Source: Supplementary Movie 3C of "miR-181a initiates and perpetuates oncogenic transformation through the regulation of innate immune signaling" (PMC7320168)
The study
The authors overexpress the microRNA miR-181a in human fallopian tube secretory epithelial cells, the proposed cells of origin of most high grade serous ovarian cancers, and test what it does to growth, nuclei, cell division and the genome. The cells were immortalized with hTERT, TP53 knockdown and mutant CDK4.

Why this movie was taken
It is part of a live-imaging set used to examine mitosis and cytokinesis and follow the fate of daughter cells. It shows FT237 cells stably overexpressing miR-181a (pmiR-181a). Green is H2B-GFP, a histone fusion delivered by BacMam that labels chromatin. Single panel, GFP channel only; a separate movie shows the merge. Inverted microscope with a live-cell chamber, one image every 2 min. The printed clock (h:min:s) runs from 0 to about 4 h 18 min. No scale is given.

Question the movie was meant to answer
How does the chromatin behave as a miR-181a-overexpressing cell divides, and what do the nuclei look like before and afterwards?

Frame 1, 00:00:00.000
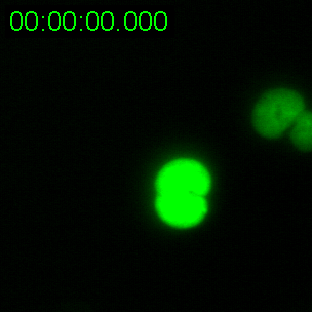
These are fallopian tube secretory epithelial cells, immortalized with hTERT, p53 knockdown and mutant CDK4, so both the G1 brake and the p53 arrest that often follows a failed division are weakened. H2B-GFP is built into nucleosomes, so it reports where the DNA is and how tightly it is packed. Normally one nucleus condenses its chromosomes, aligns them on a spindle and separates them into two equal sets, and cytokinesis then puts each set in its own cell. The experiment asks whether that sequence holds when miR-181a is overexpressed.

The central cell appears to be in interphase, because its chromatin fills broad, smooth-edged domains rather than a compact plate or chromosome arms. Those domains form two rounded lobes pressed together with a cleft between them. No membrane is labelled here, but the companion phase-contrast merge of this field shows a single cell body around both lobes, so this is a binucleate cell, probably from an earlier failed cytokinesis, or a cell with one deeply lobed nucleus. The saturated signal hides internal texture and any boundary between the lobes. The strong signal probably reflects a larger BacMam dose, and cannot be read as DNA content. A dimmer neighbouring pair of nuclei also has interphase chromatin, with a darker, nucleolus-like region in the larger one.

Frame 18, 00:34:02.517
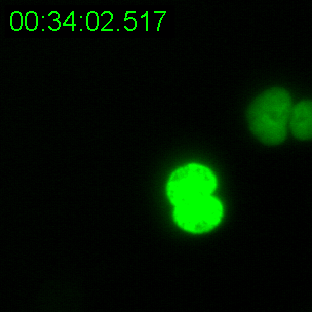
The central cell appears to be entering prophase. Its chromatin, smooth at the start, shows faint dim gaps by about 22 minutes, first near the outer edge of one lobe; by 34 minutes both lobes are mottled with crisper, slightly scalloped borders. Rising Cdk1-cyclin B activity and condensin probably drive this by packing the DNA into chromosomes and clearing the space between them. Each lobe keeps its rounded outline, so the nuclear envelopes have probably not yet broken down. Rounding of the cell could shift focus and sharpen the texture, and saturation still hides the interior.

The two lobes condense within minutes of each other, as expected if they share one cytoplasm and its mitotic kinases. This strengthens the binucleate or lobed-nucleus reading, although sister cells can occasionally enter mitosis together. The lobes also shift relative to each other while staying pressed together. The neighbouring nuclei move and change shape slightly but keep diffuse interphase chromatin.

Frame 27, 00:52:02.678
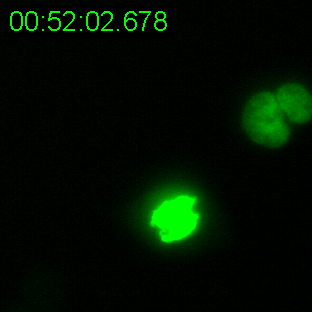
The central cell has passed into prometaphase, and the chromatin of its two lobes now forms a single mass. At 36 minutes both lobes still had rounded outlines; by 40 the chromatin had broken into coarse clumps with a ragged edge, and by 42 it had collapsed into a much smaller body. Nuclear envelope breakdown probably fell at about 38 to 40 minutes, because a faint H2B-GFP signal begins then to fill the space around the chromatin along the cell's long axis, more than doubling by 44 minutes, but hardly rises across the short axis. A glow from out-of-focus light should spread evenly, so this is probably unbound H2B-GFP released from the nuclei into a spindle-shaped cytoplasm. Microtubules can now capture the chromosomes and draw them inward.

Change then slows: from 44 to 52 minutes the mass reshapes and its cleft becomes shallower, but projecting edges, probably chromosome arms, remain and no clear metaphase plate has formed. This merging argues against two separate daughter cells, whose membranes would keep their chromosomes apart. A binucleate cell may carry extra centrosomes, risking a multipolar spindle, but none is visible here.

The neighbouring nuclei stay in interphase while the smaller shifts around the larger.

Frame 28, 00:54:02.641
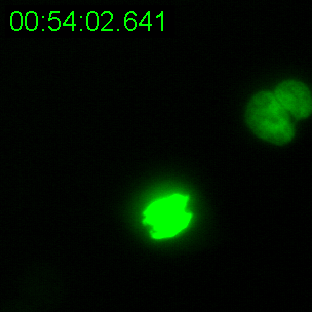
The central cell is still in prometaphase, roughly 10 to 18 minutes after the probable envelope breakdown. Its chromatin keeps nearly the same size and ragged outline, with indentations on opposite sides, and neither narrows into a plate nor separates. A small gap near one indentation has largely filled in, probably as chromosome arms shift locally. The spindle assembly checkpoint is presumably holding off anaphase while kinetochores attach, though attachments cannot be seen here and this pause is not yet unusually long.

The whole mass moves a short way from the interphase pair without changing form, so the rounded cell or its spindle has probably shifted. Stage drift alone would not explain this, because the neighbouring nuclei move partly the other way. Those two remain in interphase and now press closer together or overlap, which does not show whether they share a cell.

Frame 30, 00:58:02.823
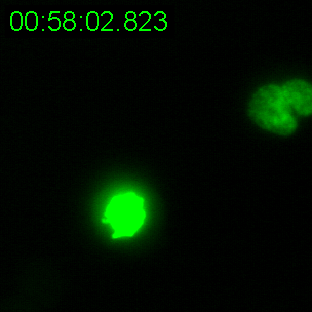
The central cell is still in prometaphase, roughly 18 to 20 minutes after probable envelope breakdown, and its chromosomes are gathering into a slightly smaller, rounder mass. The deep indentation on the side facing the interphase pair is lost by 56 minutes, when short projections stand out there, and by 58 minutes these have mostly drawn in. Microtubule motors are probably pulling stray chromosomes toward the spindle centre. On the opposite side a notch and small projections, probably chromosome arms, persist. No bar-like plate is visible, but a plate seen face-on could also look round, so metaphase cannot be ruled out.

The mass travels steadily, by nearly its own width in four minutes. A spindle moving inside a stationary cell would hardly go so far, and the companion merge shows the cell drawing in its elongated ends and rounding up, so the whole cell carries the chromosomes as it detaches and retracts. It may also roll, so some of the apparent compaction may be a new viewing angle.

The neighbouring pair keeps smooth outlines, but its chromatin becomes brighter and coarser in both nuclei. That fits the start of condensation, so this neighbour is probably entering prophase too.

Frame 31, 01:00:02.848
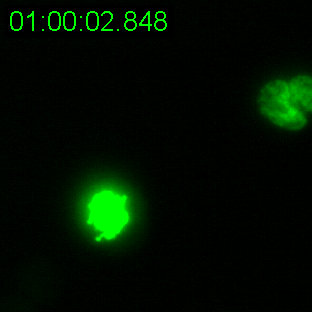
The central cell remains in prometaphase, about 20 to 22 minutes after probable envelope breakdown, with some chromosomes still outside the main group. On the side away from the neighbouring pair, one projection now extends as a thin stalk ending in a small knob, and another stands out on the side facing the pair. These are probably chromosome arms, or chromosomes not yet congressed, which would keep the spindle checkpoint active. The body of the mass stays about the same size, so the chromosomes have not visibly gathered further, and there is neither a clear plate nor separation.

The mass moves on by a little under half its width, and its surrounding haze goes with it, which fits movement of the whole rounded cell. Rolling could also bring the projections into view.

The neighbouring nuclei condense further. Both keep their rounded outlines, so their envelopes are probably intact, but their chromatin brightens and sorts into coarse strands with darker gaps, as in prophase. A focus change would sharpen the texture without brightening the chromatin this steadily. The two change together, as expected if they share one cytoplasm, and the companion merge shows both inside one cell body.

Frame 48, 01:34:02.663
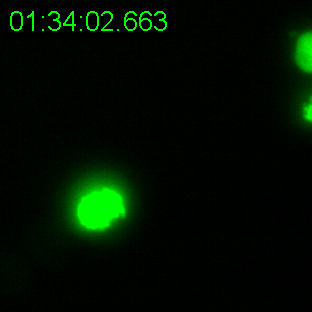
The central cell is still held before anaphase, now about 54 to 56 minutes after probable envelope breakdown, while it gathers stray chromosomes. By 66 minutes chromatin clumps stand out on opposite sides of the mass. One is drawn in by 72 minutes, but the other looks fully detached at 76 and is gone from view at 78, probably congressed, though it could have moved out of focus. Unattached kinetochores on such stragglers would keep the spindle checkpoint on. The delay is becoming long compared with many human lines. A doubled chromosome set need not cause this by itself, since untreated tetraploid HAP1 cells took about 30 minutes from envelope breakdown to anaphase and diploids about 34 [PMC10257419]. The broad, angular outline at 88 minutes could hint at a multipolar spindle, but rolling could also produce it. The mass is rounder by 94 minutes, unseparated and with one projection.

The neighbour has also entered mitosis, from two nuclei like the central cell. Both condense, their outline turns ragged between 62 and 64 minutes, when their envelopes probably break down, and by about 68 minutes no boundary remains between them in the single compact mass. A smooth, brighter interphase nucleus later appears beside it; it comes from outside the field, and the companion merge places it in a separate flat cell.

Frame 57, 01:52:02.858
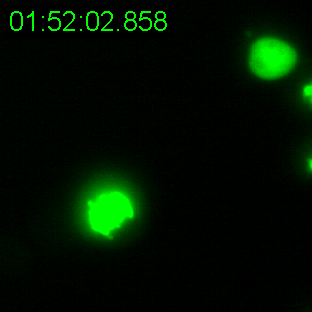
The mitotic neighbour appears to have entered anaphase, while the central cell has not. The neighbour's chromatin is a single compact mass at 104 minutes but two masses by 106, and these move in opposite directions, fast at first and then more slowly, until by 112 they lie more than a nuclear diameter apart. APC/C has presumably triggered cohesin cleavage, letting the spindle pull sister chromatids apart. That is about 40 minutes after its own probable envelope breakdown. Both sets are cut off by the field edge, so equal segregation and cytokinesis cannot be judged.

The central cell is now about 72 to 74 minutes past probable envelope breakdown, still one ragged mass whose projections come and go, without a clear plate. Sustained checkpoint signalling from poorly attached chromosomes is the likely reason. The neighbour under the same conditions also started with two nuclei and yet divided sooner, so two nuclei alone do not account for the delay; a particular chromosome or spindle problem in this cell is more likely.

The smooth interphase nucleus moves further into view, accompanied by a faint small body that may be a micronucleus.

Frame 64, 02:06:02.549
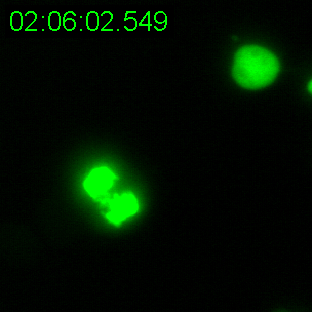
The central cell has entered anaphase, about 80 to 90 minutes after probable envelope breakdown. Its chromosomes first gather from a ragged mass into a narrower, oblong plate, clearest at 122 minutes, which fits metaphase alignment. The mass is broader at 124 minutes, probably as the sister sets begin to part, and two masses lie apart by 126, across the plate's long axis. Checkpoint signalling has presumably ended, letting APC/C activate separase to cut cohesin. Two poles therefore dominate, which weakens my multipolar suggestion, although extra centrosomes could still be clustered.

Separation is not clean: fainter chromatin strands span the gap. They could be lagging chromosomes from merotelic attachments, bridges of unresolved DNA, or long arms still trailing this early. The masses look similar in size, but saturation prevents comparing DNA content, and cytokinesis cannot be judged.

One of the neighbour's chromosome sets leaves view; the other stays compact at the field edge. The interphase nucleus and its small companion body move together, consistent with a micronucleus.

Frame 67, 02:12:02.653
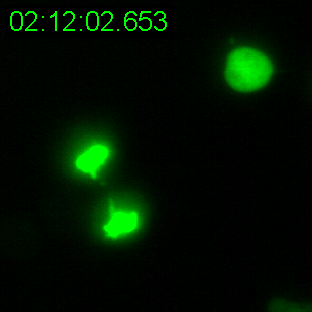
The central cell drives its two chromosome sets further apart through later anaphase, and the chromatin linking them thins and parts. Separation slows: the sets move about half as far again in the first two minutes, then take smaller steps, until by 132 minutes they lie roughly twice as far apart as at 126. Spindle elongation probably contributes, with kinetochore fibres pulling early on, but no microtubules are labelled.

The broad tangle seen at 126 minutes becomes one narrow strand at 128, shows a gap by 130, and ends as two opposed tails with a faint speck between them. This strand favours a chromatin bridge or badly lagging chromosomes over ordinary trailing arms. It may have been resolved by topoisomerase II, snapped, or thinned below detection. The speck could seed a micronucleus if it stays outside both sets.

One set is smoother and more oblong, while the other stays ragged. The dark gap fits separating cytoplasm, and the companion phase-contrast merge of this cell shows a waist at 128 minutes that deepens into a narrow neck by 132. Cytokinesis has therefore begun, with the furrow closing where the tails and speck lie. The interphase nucleus keeps its small companion.

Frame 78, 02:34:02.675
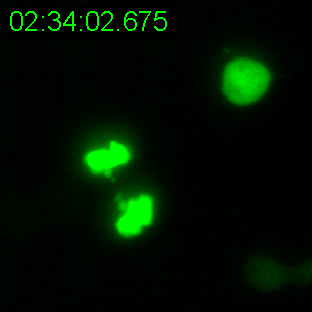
The central cell's two chromatin sets have probably passed through telophase and are rebuilding nuclei. Both enlarge gradually and lose most of their ragged edges, becoming lobed by about 144 minutes. Falling Cdk1 activity would allow chromosomes to decondense and nuclear envelopes to reassemble; envelopes closing around uneven chromosome groups could produce the lobes, although neither event is labelled and turning of the sets also alters their outlines.

The sets stop separating and end slightly closer together, as expected once spindle elongation is over and daughters begin to relax or spread. They have not merged, and the companion merge shows two rounded daughters with a deep furrow between them throughout, so the furrow has not regressed. Whether the last link has been cut is unknown.

Missegregation debris persists. The speck stays beside one set's shortened tail, while the other's pointed tail becomes a dim, clumpy patch outside its main mass. These could form micronuclei or nuclear buds. No continuous bridge is visible, though a fine one could escape detection.

The interphase nucleus and its small companion still travel together. A dim, diffuse nucleus enters from the field edge with a narrow extension, its origin unclear.

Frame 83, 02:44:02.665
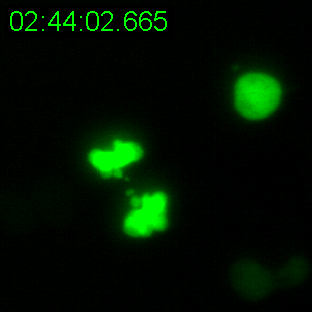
The two daughter nuclei are still re-forming, about 40 minutes after anaphase onset, and the missegregated chromatin is becoming separate small bodies instead of rejoining them. Each main mass widens by roughly a tenth and its lobes become rounder, as expected if chromosomes decondense and nuclear import swells the new nuclei. The companion merge shows the daughters flattening onto the dish over the same minutes, which probably adds to the widening. The deep lobing persists, so envelopes probably closed around uneven chromosome groups.

The dim patch beside one set resolves into a rounded body and a smaller oval one, while the other set's tail broadens into a row of small clumps with the speck still beyond. All lie on the sides facing each other, where the strand spanned the gap in anaphase, so they are probably its remnants becoming micronuclei or buds. The sets keep their spacing and drift together; in the merge only a narrow neck still lies between the daughters, so cytokinesis is far advanced, but abscission is not shown.

The dim nucleus's "extension" now proves to be a second rounded nucleus. Whether the pair shares a cell is unclear.

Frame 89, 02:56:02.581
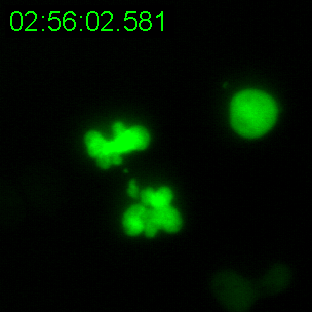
The two daughter nuclei are decondensing about 50 minutes after anaphase onset, and as they swell they become clusters of rounded lobes instead of smooth ovals. H2B-GFP drops below saturation across most of one daughter from about 168 minutes, revealing dim seams between its lobes. The other keeps a saturated core, with only its outer lobes dimming by 176. The same histone spread through a larger volume would cause this, so that daughter is probably decondensing later or has thicker or more heavily labelled chromatin.

The lobes round up individually and the clefts deepen, as expected if nuclear envelopes formed around separate chromosome groups and import now inflates each. Whether they are joined or separate micronuclei cannot be resolved.

Beside the dimmer daughter, the rounded and oval bodies come to touch or overlap, so their boundary blurs, and the two are now visibly set off from the main nucleus, which favours micronuclei over a bud. The speck remains between the daughters. The nuclei move apart by about a fifth, reversing their earlier approach, as the daughters spread. The companion merge shows two daughters spreading with a pinched zone between them; abscission remains unproven.

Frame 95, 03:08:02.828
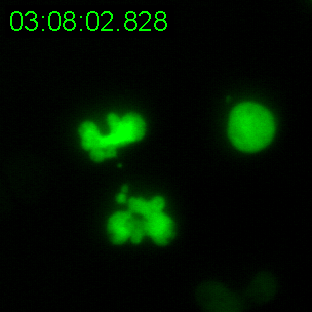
The two daughter nuclei stay lobed about an hour after anaphase onset, and the dimmer one is opening into a ring. Its lobes move outward, widening the cluster by roughly an eighth, while a dark gap appears near its centre by about 180 minutes and then enlarges. Its last bright lobe also dims, as expected if decondensation continues there. Chromosome groups probably reformed nuclei around a space once occupied by the spindle pole, and flattening of the daughter may now be exposing that space. A thin region or a change of tilt could look similar. The other daughter keeps nearly the same outline, but its saturated core shrinks by about a third, so it is decondensing too, still behind its sister.

The elongated pair of bodies beside the ring resolves by 182 minutes into two, one larger and one smaller. They are therefore probably two micronuclei, though a thin link may remain. Neither these nor the speck rejoins a nucleus. The daughters move apart by nearly another fifth, which fits two separate cells but does not prove abscission.

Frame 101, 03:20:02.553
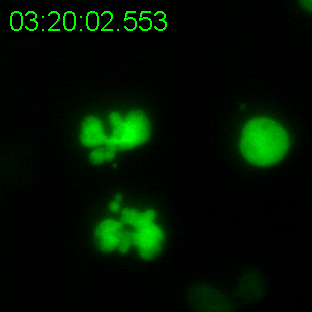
The brighter daughter is now catching up in decondensation, about 75 minutes after anaphase onset. The saturated bar across its nucleus shrinks to a patch in the largest lobe, while the lobe at the opposite end rounds up and keeps only a narrow chromatin link to the rest. Loosening chromatin and nuclear import probably inflate each lobe within its own contour, so the nucleus becomes more divided instead of smoothing out. Whether the link lies inside one continuous envelope cannot be seen.

The other daughter keeps its lobed ring, but the central gap does not widen further, so the opening seen earlier has stalled.

The daughters move about a tenth further apart, mainly because the ring-shaped one travels. Its two micronuclei follow it, whereas the speck stays near the brighter daughter's small lobes. That split suggests the fragments lie in different cytoplasms and favours completed cytokinesis, without proving it.

The smooth interphase nucleus and its faint companion also move together, further supporting a micronucleus.

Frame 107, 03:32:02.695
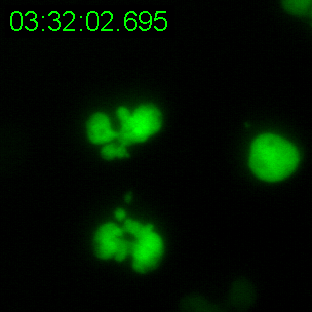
The two daughters are moving apart with their reforming nuclei still abnormal, nearly 90 minutes after anaphase onset. Both now travel, and the distance between them grows by roughly a sixth, probably as the cells spread and migrate. This fits completed cytokinesis, although an uncut midbody could still join them.

The missegregated fragments sort further. The speck closes in on the brighter daughter's small lobes and nearly touches them, but overlap is not proof of fusion. Of the other daughter's two micronuclei, the larger follows its nucleus while the smaller lags, so the gap between them nearly doubles. They are therefore separate bodies, or joined by a link too thin to see. My earlier remark that both follow the nucleus holds less well for the smaller one, whose cell is now uncertain.

The ring-shaped nucleus keeps its gap, but one outer lobe draws in toward the main mass, or tilts from view. The brighter nucleus retains its deep clefts and narrow link, so decondensation has not restored a normal shape.

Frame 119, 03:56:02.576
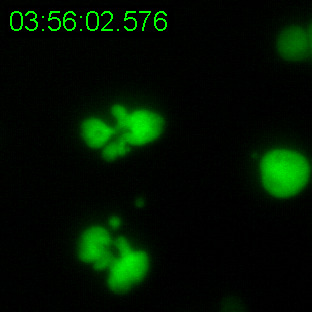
The daughters remain in early interphase with multilobed nuclei about 110 minutes after anaphase onset, and further decondensation reshapes the lobes without joining them into one oval. In the brighter daughter the saturated core fades and its largest lobe becomes smoother. The far lobe tapers to a thinner link as the cleft beside it opens, so the nucleus now looks like petals around a narrow centre. Envelopes assembled around separate chromosome groups probably hold this shape, though a shared envelope cannot be excluded.

The ring-shaped nucleus turns by roughly 20 degrees as its daughter travels, and its gap opens toward the micronuclei. Cytoskeletal forces on the nucleus or turning of the whole cell could do this; tilt may contribute. The larger micronucleus follows it, while the smaller moves sideways and their spacing grows by about two-thirds, making a link between them less likely.

The daughters move apart by about another eighth, still without proof of abscission. The smooth interphase nucleus keeps its faint companion, which now lies closer. Other interphase nuclei move in at the field edge, from cells outside this division.

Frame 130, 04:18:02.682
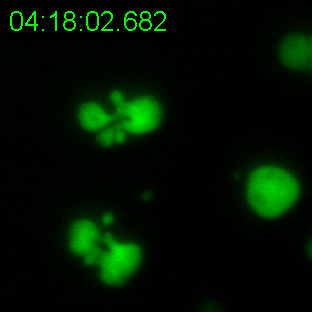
The daughters end the recording in early interphase with multilobed nuclei, about 130 minutes after anaphase onset, and their errors have not been repaired. In the brighter daughter, the small lobes round up and part: one becomes a bead on a narrow neck, while two on the opposite side become distinct. Continued nuclear import within constricted or separate envelopes probably causes this, though no envelope is labelled. The speck is no longer distinguishable beside them, perhaps overlapping a lobe or out of focus.

The ring-shaped nucleus keeps its gap and its nearby larger micronucleus. The smaller micronucleus moves away, widening their spacing by roughly two-fifths, so the two may lie in different cytoplasms. The daughters drift only slightly further apart; two separate cells remain likely, but abscission is unproven.

The smooth interphase nucleus gains about 7% in area, through growth or flattening, and travels with its probable micronucleus. This movie alone cannot attribute the abnormal division to miR-181a, because the cell probably began binucleate or deeply lobed and no control is shown.

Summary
In these p53-depleted fallopian tube cells, H2B-GFP tracks DNA through condensation, spindle alignment, separation and nuclear rebuilding. The central cell starts with two pressed-together interphase lobes, probably two nuclei in one cell. Both condense together by 34 min. At about 38–40 min the envelopes probably break down, as H2B-GFP begins to spill into the cytoplasm, and by 42 min the chromosomes form one mass. They then stay ragged, with stragglers, until anaphase 84–88 min after breakdown, presumably while unattached kinetochores sustain the spindle checkpoint. A neighbour that also starts with two nuclei in one cell enters anaphase by 106 min, about 40 min after its own breakdown.

The central cell forms an oblong plate at 122 min and two masses by 126. A chromatin strand spans the gap, thins and parts by about 130–132 min, leaving tails and a speck. From about 144 min the daughter nuclei rebuild as lobes instead of ovals. One opens into a ring by 188 min, and fragments remain outside as probable micronuclei. At 258 min both daughters are still multilobed and further apart, probably as two cells.

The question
The movie answers this largely for one cell. It shows an abnormal chromatin sequence: two joined lobes before division (0 min), one prolonged ragged mass (58 min), separation into two main sets with residual tails and a speck (132 min), then multilobed nuclei with detached fragments (188 and 258 min). The authors list the cell as a lagging-chromosome example, and the strand and fragments fit this, though a bridge could look similar. Decondensation does not restore a normal shape.

The companion phase-contrast merge adds the cell outline: one body around both lobes at the start, and a furrow pinching it to a narrow neck by 132 min, after which two daughters spread. Abscission is not shown, nor whether the starting lobes were two nuclei or one. Saturation prevents comparison of DNA content through mitosis. In the paper's scrambled-miR movie, filmed with a different nuclear marker, one rounded nucleus gives two compact oval ones. One cell of each kind cannot show that miR-181a caused these defects, which may follow from the cell's abnormal starting state.

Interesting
First, the central cell takes about twice as long as its neighbour to reach anaphase, although both start with two nuclei. Two nuclei alone are therefore a poor explanation, and tetraploid HAP1 cells are not slower than diploids (about 30 against 34 min; PMC10257419). Extra centrosomes that must first cluster, or damaged chromosomes, are guesses; p53-deficient tetraploid mouse fibroblasts cluster centrosomes less well (PMC3208627). Tubulin and centrin imaging, with Mps1 inhibition to test checkpoint dependence, in mononucleate and binucleate cells of both genotypes would test it.

Second, daughter nuclei become petals or a ring around a gap. Envelopes may have closed around separate chromosome groups beside a spindle pole. I am confident of the lobing, less so of this origin. Lamin and centrosome markers with three-dimensional imaging would show whether lobes share an envelope.

Third, two fragments beside the ring-shaped nucleus diverge, the smaller ending between the daughters. They could be micronuclei inherited by different cells. I am fairly confident they are separate, but unsure of ownership. A membrane marker would assign them; centromere FISH would distinguish whole chromosomes from acentric pieces, and cGAS with an import reporter would reveal rupture.

